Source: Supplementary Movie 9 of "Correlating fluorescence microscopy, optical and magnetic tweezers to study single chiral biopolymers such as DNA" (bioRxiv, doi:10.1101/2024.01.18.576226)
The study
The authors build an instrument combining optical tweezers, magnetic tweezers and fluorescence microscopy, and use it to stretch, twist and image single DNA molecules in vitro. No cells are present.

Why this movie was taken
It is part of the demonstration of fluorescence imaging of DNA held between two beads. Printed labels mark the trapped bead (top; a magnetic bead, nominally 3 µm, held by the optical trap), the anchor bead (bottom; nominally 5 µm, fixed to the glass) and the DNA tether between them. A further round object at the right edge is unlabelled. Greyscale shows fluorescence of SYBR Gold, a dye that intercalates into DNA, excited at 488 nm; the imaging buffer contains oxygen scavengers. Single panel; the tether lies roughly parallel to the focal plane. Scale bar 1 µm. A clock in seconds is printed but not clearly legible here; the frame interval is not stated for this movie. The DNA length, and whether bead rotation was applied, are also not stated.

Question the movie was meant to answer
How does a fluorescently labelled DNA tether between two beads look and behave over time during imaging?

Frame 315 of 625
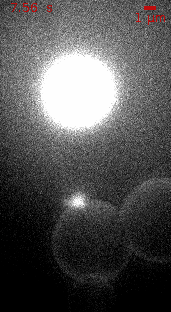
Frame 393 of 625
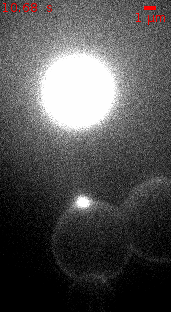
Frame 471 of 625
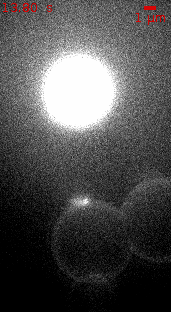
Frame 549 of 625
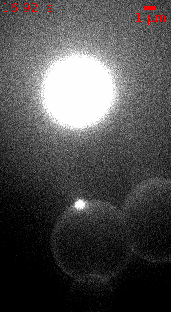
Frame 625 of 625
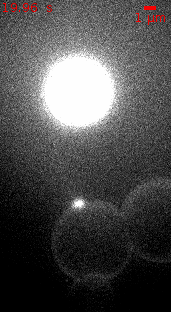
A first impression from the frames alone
The relaxed, tension-free coil sheds a labelled piece and loses about two-fifths of its signal in a step. Frames: at 12.12 s (frame 428) a separate spot stands about 2 to 3 µm from the coil and is gone by 12.76 s. The notes record a faint earlier spot from 11.08 to 11.40 s and a lasting drop in coil signal, while the bead rim and background barely change. Knowledge: bleaching is normally gradual and produces no drifting spot, and intercalating dyes can promote light-driven cutting of DNA. Inference: DNA left the coil with no stretching load, so force alone cannot explain every loss here. Either a chain was cut or a whole second molecule was released from the bead.

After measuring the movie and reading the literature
A slack DNA clump sheds a drifting piece
After a dye-stained DNA tether snaps and shrinks to a clump on its bead, the clump dims by about a third as one, and probably two, small glowing pieces drift away; the cause was not tested, and cutting of slack stained DNA by imaging light is already known.

What cannot be settled comes first. This is one clump in one movie, without a light-dose or scavenger control, so why DNA left is untested. None of five other movies gives a clear repeat; Movie 8 has one possible case among unrelated drifting blobs.

What is seen is nevertheless real. After the tether snaps it shrinks to a bright clump on the anchor bead. About 4 s later the clump stretches, splits at frame 423, and a spot stands free from 427, then wanders outward by about 1 µm per 0.08 s until lost. The first reader's fainter earlier spot is also there, at frames 403-411. Clump signal falls in two steps of about 8k each, 31% in total (95% range 14.7-18.4k of 52.6k), and all nine of the large falls among 140 positions tested after the snap sit around these spots. A second background method gives 30-40%. Bead rim, interior and halo change by only 1-6%.

The bookkeeping is sound for the second spot: in 4 of 4 background corrections the total holds while the spot is in view and drops after it goes. For the first spot the total drops in only 2 of 4, so that departure is probable, not shown. Three other results argue for caution. The clump splits and closes again at 379-381 and 543-545. It dims by as much before the snap, more slowly and with no free spot. It dips and partly recovers near 565-580.

The reader's statement that DNA left without a stretching load stands. That the retracted tether itself was cut does not follow: a free-ended blob already moved at the tether foot before the snap, so the clump likely holds two or more molecules. Photocleavage is my best guess (about 55%), because the authors attribute tether breakage to photodamage and the anchoring handle carries about 32 digoxigenins. Release of a whole neighbour (about 28%) is not excluded.

The paper's Fig. 4h stops at retraction; Fig. 5f shows nick and break of another tether; Supplementary Figs 11 and 14 do not show the event. Breakage of free, unpulled stained DNA under imaging light has been filmed molecule by molecule (PMC5561226). What remains new is only the setting. The practical point is small: clump brightness after a snap is not a stable measure of how much DNA the tether held.

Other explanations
1. A whole neighbouring molecule released from the bead (digoxigenin bond, antibody or bead coating): about 28%. For: more than one molecule at the foot; overlapping step sizes. Against: multivalent handle (resistance inferred). A cut close to the bead would look the same.
2. A strand already severed at the snap disentangling later: about 10%. For: timing after the snap. Against: no direct sign.
3. Passing free DNA: about 4% for spot 2, about 20% for spot 1. For: free blobs in Movie 8; spot 1 not conserved in 2 of 4 corrections. Against, spot 2: split, streak, and 4 of 4 conservation.
4. A long arm still attached that went out of focus: about 3%. For: arms extend and return at 379-381 and 543-545. Against: spot 2 kept moving away, and flux stayed low for 8 s.
5. Bleaching, focus, splice or display scaling as the whole cause: about 1%. Depth change can alter coil flux and may contribute to step size.

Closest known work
Nearest: PMC5561226 (opened at keyword passages). Same: individual stained DNA molecules free in solution, without pull, seen to break in real time under imaging light, by a two-step nick mechanism. Differs: YOYO-1, T4 DNA, no bead. Left as new: only the setting, a SYBR Gold-stained clump on a bead after a tether snap (1 case), with the cause untested.
PMC6868158 (opened at keyword passages): photo-induced cleavage of YOYO-1-stained DNA in a flow-cell digestion control. Differs: flow-stretched, other dye.
PMC8136779 (opened at keyword passages): SYBR Gold binding and photophysics; no shedding in the passages returned.
PMC4191378 and PMC4582843 (abstracts only): attachment failure under force; differs because there is no applied force here.

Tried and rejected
First background contained the coil and overstated the loss; replaced. The claim that both departures balance the lost signal was withdrawn for spot 1, which fails in 2 of 4 corrections. Splitting as evidence of shedding was rejected, since the coil splits and closes at 379-381 and 543-545. Step-like loss as proof was rejected: falls just as large occur pre-snap. Size from diffusion rejected: 1.4-2.8 µm²/s from 3-4 steps. Base pairs per step rejected: clipping, depth and hidden tether length. Scripts in checks failed; only the scale bar came from 13.

